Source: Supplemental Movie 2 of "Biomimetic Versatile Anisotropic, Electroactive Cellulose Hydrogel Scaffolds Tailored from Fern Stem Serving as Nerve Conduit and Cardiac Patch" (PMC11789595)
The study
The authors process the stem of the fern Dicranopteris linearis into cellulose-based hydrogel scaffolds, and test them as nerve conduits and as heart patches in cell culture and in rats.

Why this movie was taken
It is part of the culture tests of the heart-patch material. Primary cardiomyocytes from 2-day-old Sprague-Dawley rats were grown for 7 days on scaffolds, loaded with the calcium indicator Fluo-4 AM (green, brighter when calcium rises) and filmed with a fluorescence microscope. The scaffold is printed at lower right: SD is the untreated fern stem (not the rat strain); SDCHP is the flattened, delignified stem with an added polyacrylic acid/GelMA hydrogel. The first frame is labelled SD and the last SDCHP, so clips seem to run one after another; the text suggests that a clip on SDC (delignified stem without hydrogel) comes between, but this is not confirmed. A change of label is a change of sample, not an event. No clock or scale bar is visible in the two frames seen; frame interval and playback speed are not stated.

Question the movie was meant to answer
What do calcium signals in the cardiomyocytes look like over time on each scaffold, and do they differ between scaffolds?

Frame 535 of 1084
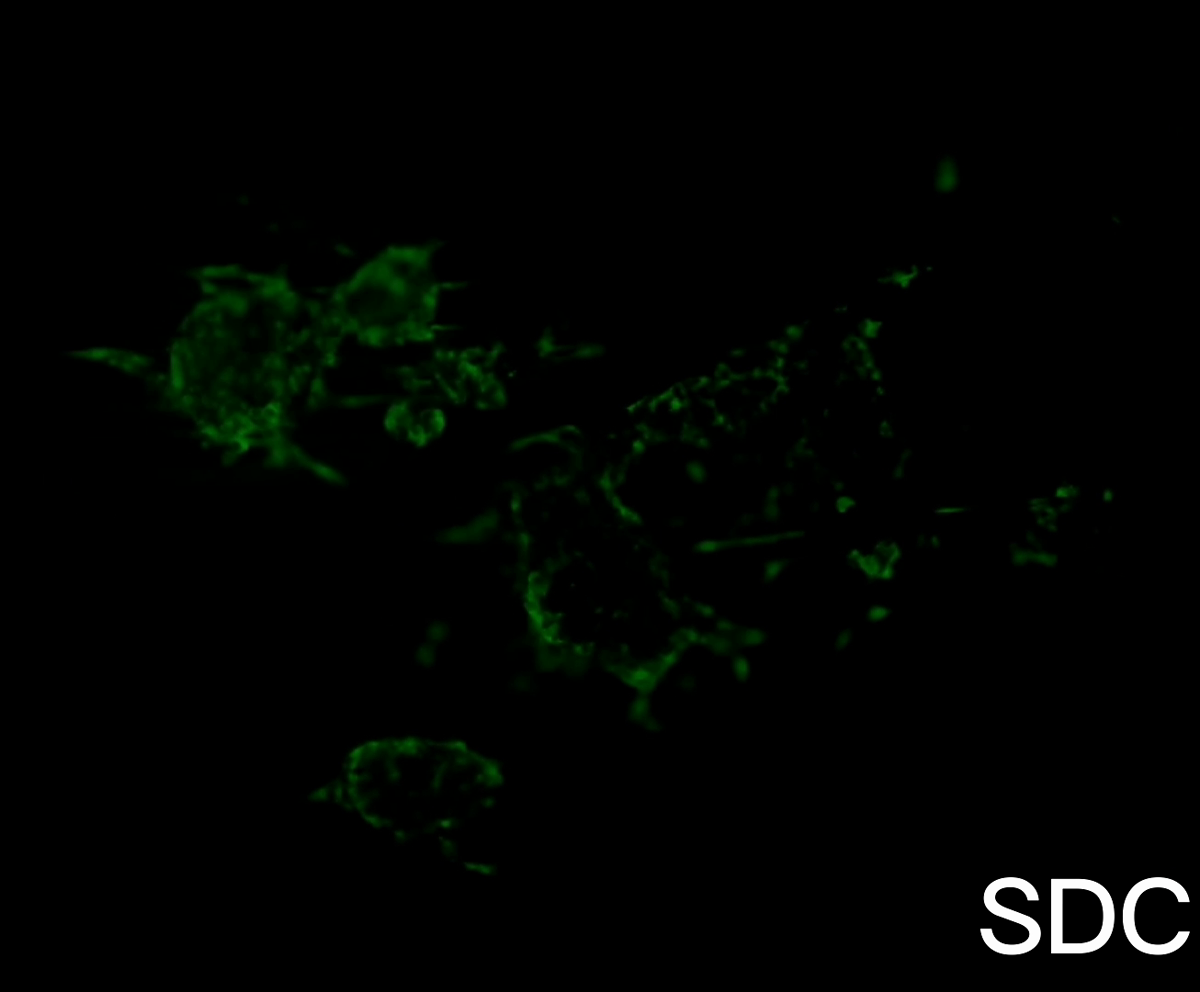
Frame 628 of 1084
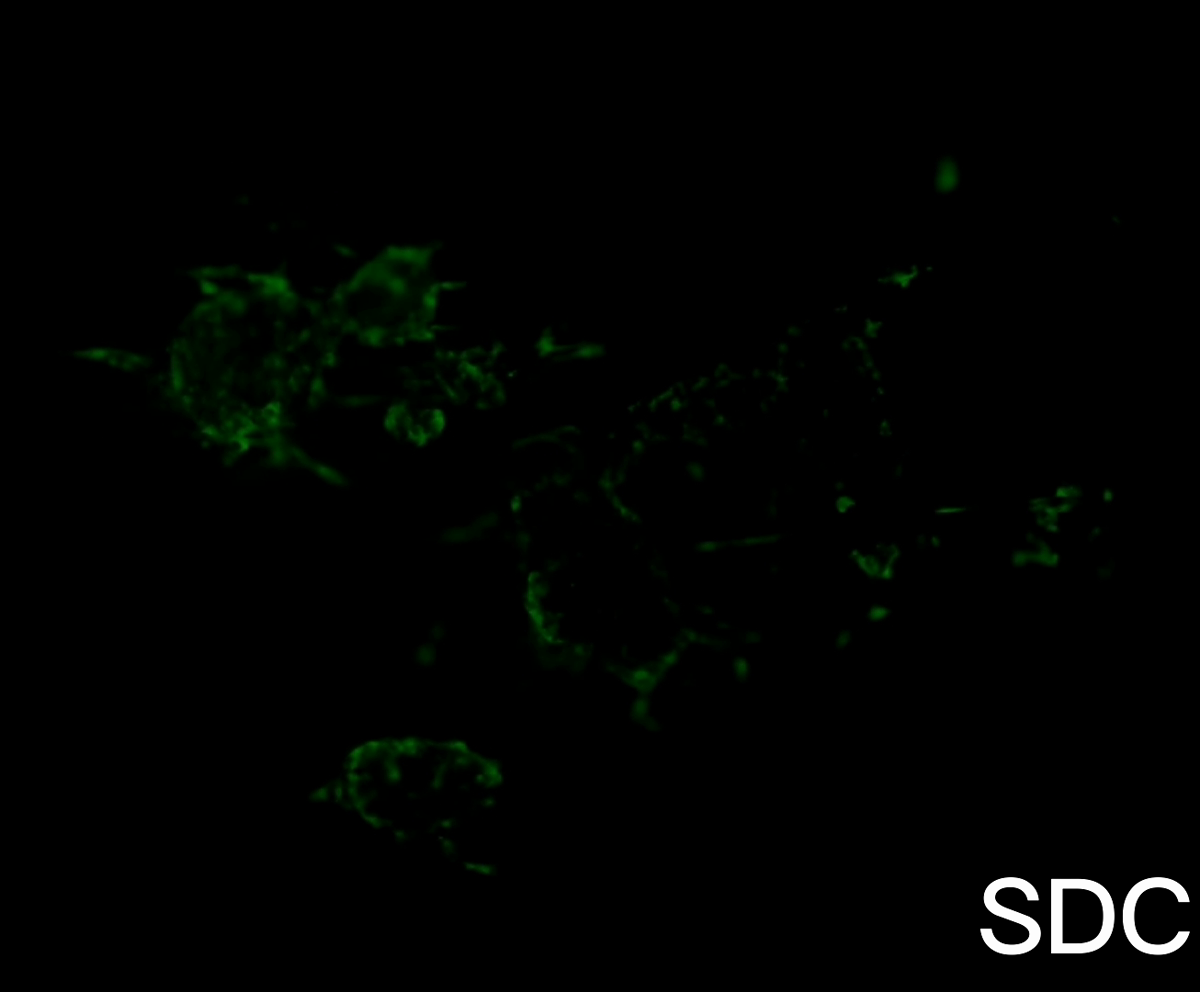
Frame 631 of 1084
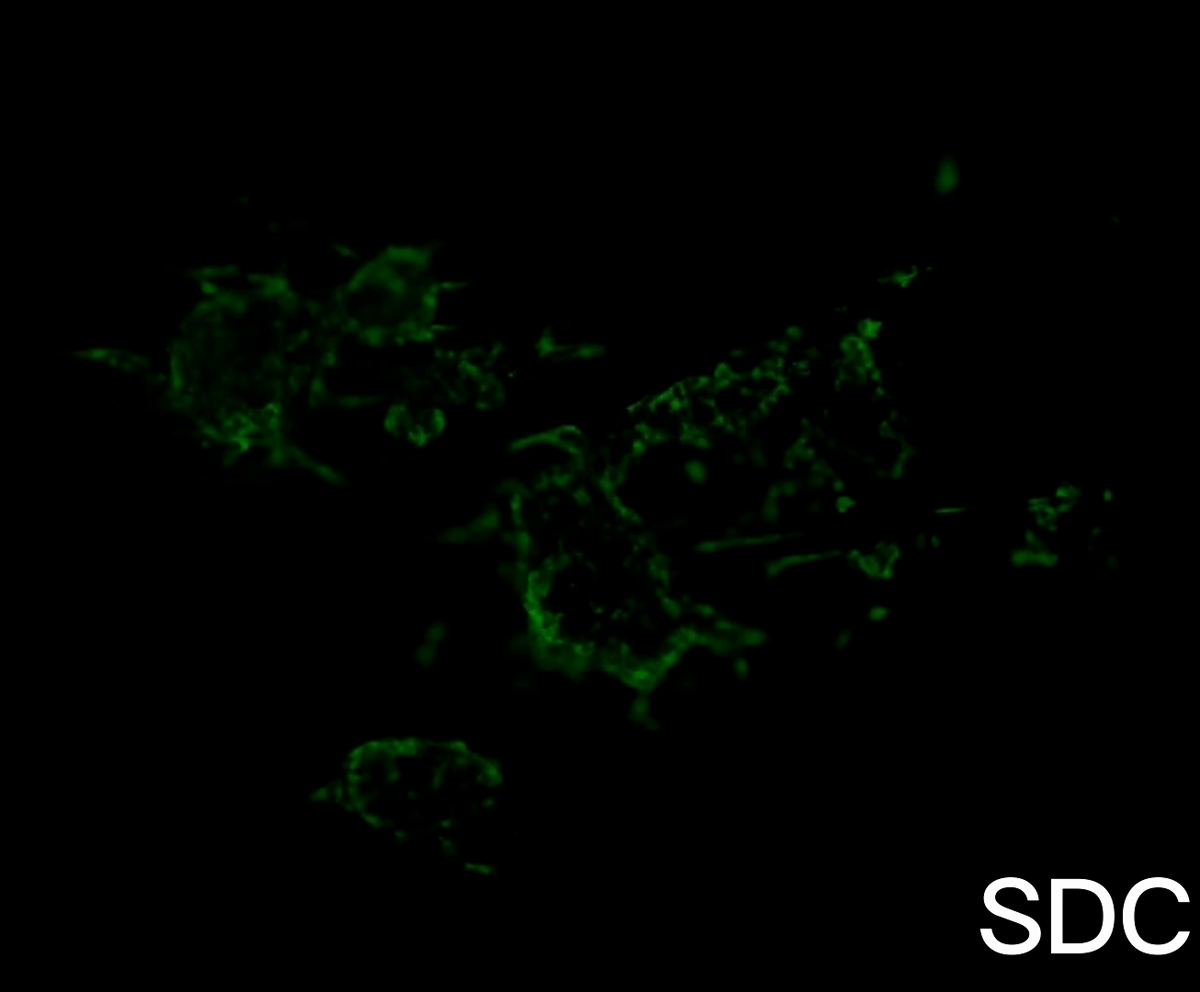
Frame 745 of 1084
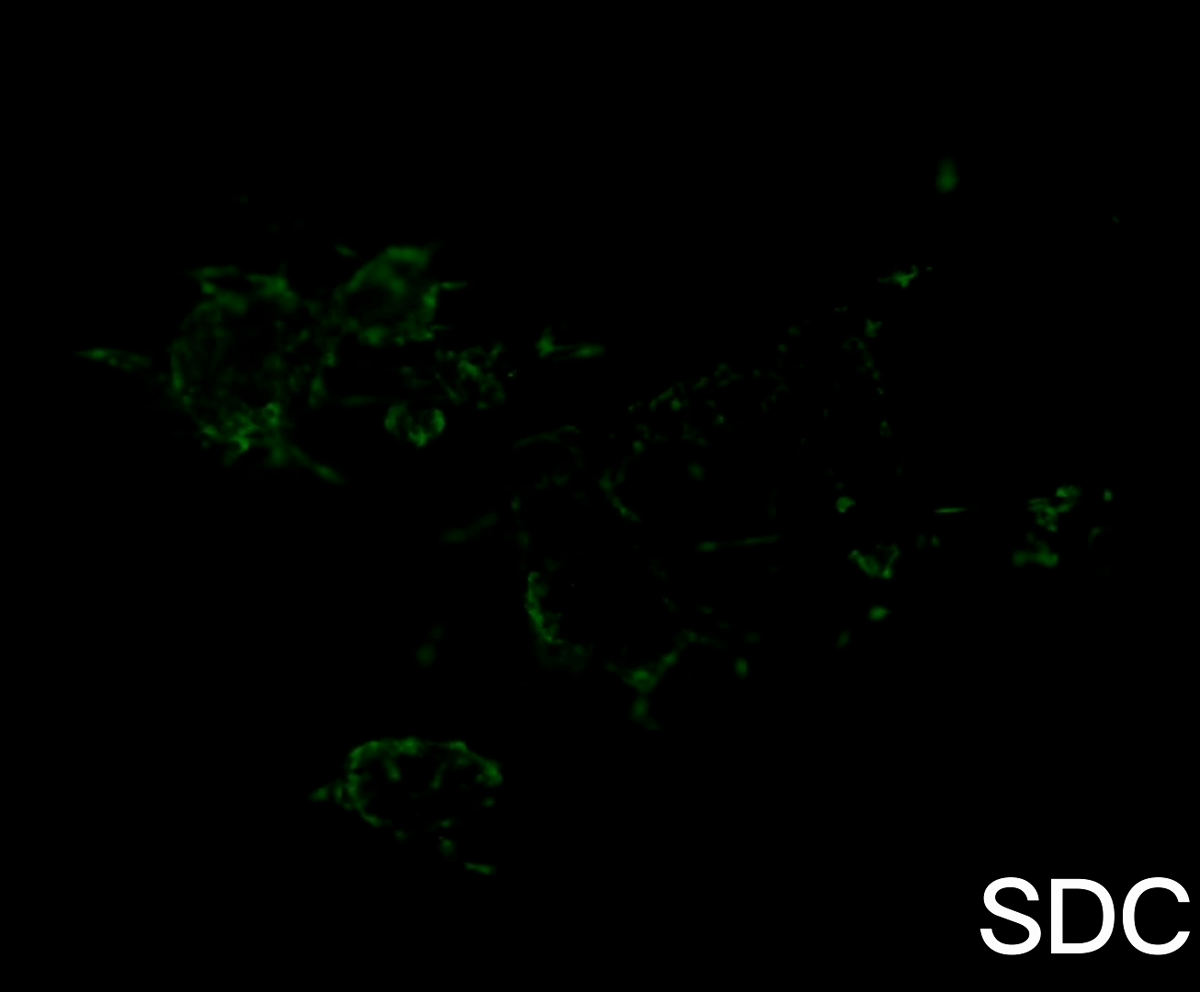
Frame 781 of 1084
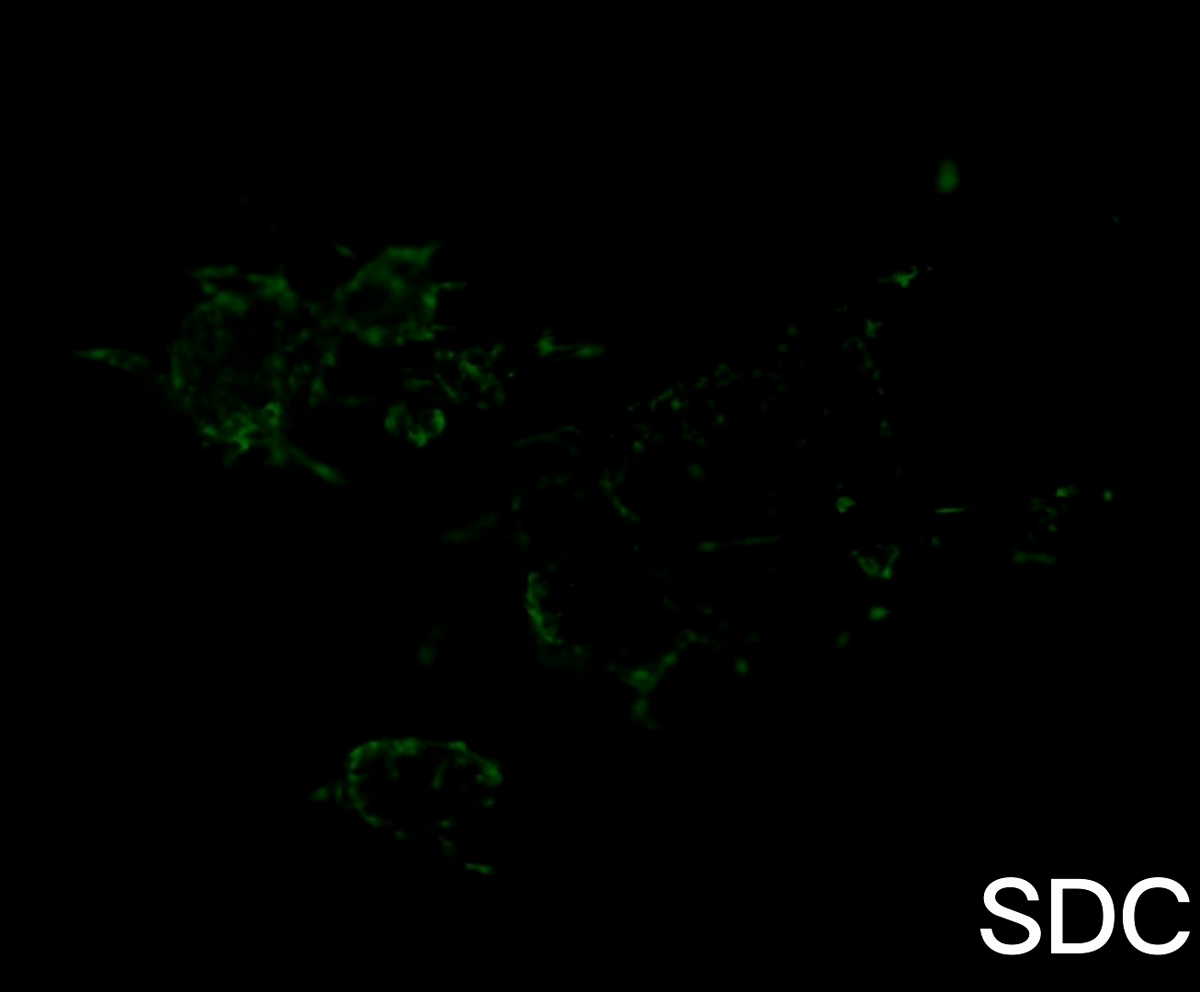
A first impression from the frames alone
The upper aggregate jumps to a raised calcium level and never fully returns or fires again. The frames show a dim aggregate until about 520, a sharp rise by 535, a partial fall within about 10 frames, and then a raised signal that declines slowly to 781 and stays above its start. The lowest clump does not make this step, so a lamp or exposure change is unlikely. The central aggregate clears its transients over the same clip. I infer a lasting change of state, such as held depolarisation, calcium overload or failed clearance, after one event. Unrecovered sodium channels could explain why it does not fire again. A lasting focus shift of this clump alone is an alternative.

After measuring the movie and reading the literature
One heart-cell clump stays calcium-bright after one event
In one 300-frame clip, a single clump of rat heart cells lights up almost together once and then fades slowly without reaching its earlier level, but the clip is too short, and lacks the tests, to tell lasting damage from a slow recovery.

What cannot be tested comes first: there is no voltage, viability, calcium-insensitive or longer recording, so neither the cause nor the permanence of this event can be decided. What is left is one aggregate in one clip.

A beating heart cell must raise calcium and then remove it. On delignified stem (SDC), the upper aggregate is quiet for about 40 frames, brightens about threefold at 531-535, falls part of the way within ten frames, then fades slowly. Six of 7 outlined bodies reach half-rise at 535; the far-right pair follows at 543 and peaks at 583. All 7 end above their start, with 28-53% of the rise left. The central network fires twice and clears both times, and the lowest clump does not step. In a matched 120-frame window, 86 of 122 upper tiles stay more than 25% of the rise above baseline, against 0 of 146 elsewhere on SDC, 2 of 80 on SD and 0 of 1807 on SDCHP.

This is neither drift nor a lasting focus change: nothing shifts by more than 0.1 pixel, and sharpness falls at the step as it does in a normal transient. Dimming elsewhere works against the finding.

Several measurements speak against a lasting state. Over the whole clip 94 of 122 upper tiles come within 25% of baseline at some moment, 39 within 10%, and one spindle falls to 11% of its rise. The signal is still falling when the clip ends. 'Never returns' should read 'has not returned in this clip'.

'Never fires again' holds for the whole aggregate only. A cell-shaped patch brightens alone twice. Local bumps look commoner after the step, but with brightness-scaled thresholds the contrast drops to about twofold (39 before, 66-86 after), and 84 of 205 rises fall on playback freezes. I hold this part loosely. With 90% of pixels at zero, ratios are not calibrated.

The best account is a nearly joint release followed by slow or incomplete clearance. Overload, held depolarisation and slow non-myocyte clearance are not separated.

The paper calls SDC signals weak and disorderly and plots three points, none in this aggregate; the other figures opened and the supplement add no calcium data. The nearest known result opened is PMC7771078: a sustained rise in a myocyte cluster after one cell is killed, half-recovering in 39-62 s. Only the spontaneous onset is new here, with n = 1. A recording of minutes with pacing, a voltage dye and a viability stain would decide.

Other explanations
(1) Ordinary but slow transient, or non-myocytes: fits the steady fall and the late, rounded rise of the far-right pair; fit asymptote 14.8 +/- 0.65 above baseline 10.6 in the left body, but the spindle fits are unconstrained. Against: the central network clears in about 40 frames. It is one form of the best account; cell type untested.
(2) Irreversible overload or dying cells: no contracture (shift at most 0.1 px), and Fig. 6b shows viability near 99% on SDC at 7 days (read off the bar, not this field). About 10%, untested.
(3) Held depolarisation with unavailable sodium channels: untested; about 5%.
(4) Focus or thickness change: separate bodies step while neighbours do not, with no shift and the same sharpness change as in a normal transient. Below 5%; no calcium-insensitive dye.
(5) Lamp, exposure or splice: against it, the lowest clump does not step. Codec, freezes and zero clipping remain live for the small bumps.

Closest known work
Nearest: PMC7771078 (opened, passages). Rat embryonic cardiomyocyte clusters, Fluo-4; killing one cell raises calcium in connected myocytes, half-recovery 39-62 s, beating stops and returns. Same: sustained rise confined to a cluster while distant cells cycle. Different: laser injury and a slow spread, with recovery seen. Left as new: only a spontaneous, nearly joint onset in one aggregate, n = 1.
PMC9842683 (opened, passages): saponin-injured rat heart, asynchronous waves then high static fluo-4; imposed injury, single-cell waves resolved, which they are not here.
PMC3338611 (opened, passages): coupled neonatal rat myocytes oscillate together, isolated ones do not.
PMC12047796, PMC10927084 (openings only): models of early afterdepolarisations; a lead, not a test.

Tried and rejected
First small-cluster region included central-network pixels and gave false steps; redrawn. Loss of sharpness as proof of defocus: the central transient does the same. Onset direction: fraction of rise at 531 is 0.03-0.18 with no trend, so none resolved. Start-versus-end comparison across clips: SDCHP ends in a transient. Fixed-threshold bump count alone: biased by brightness, redone, then checked against freezes. First persistence count, 28 of 268 SDC tiles: mixed upper and other tiles and unequal windows; replaced by matched windows. Claim that none of the SD tiles pass: withdrawn, 2 of 80 do in the matched window. Claim that all bodies rise jointly: narrowed to 6 of 7. Not claimed: that the lowest clump is already in the same state; its tiles are more correlated and its rate varies.

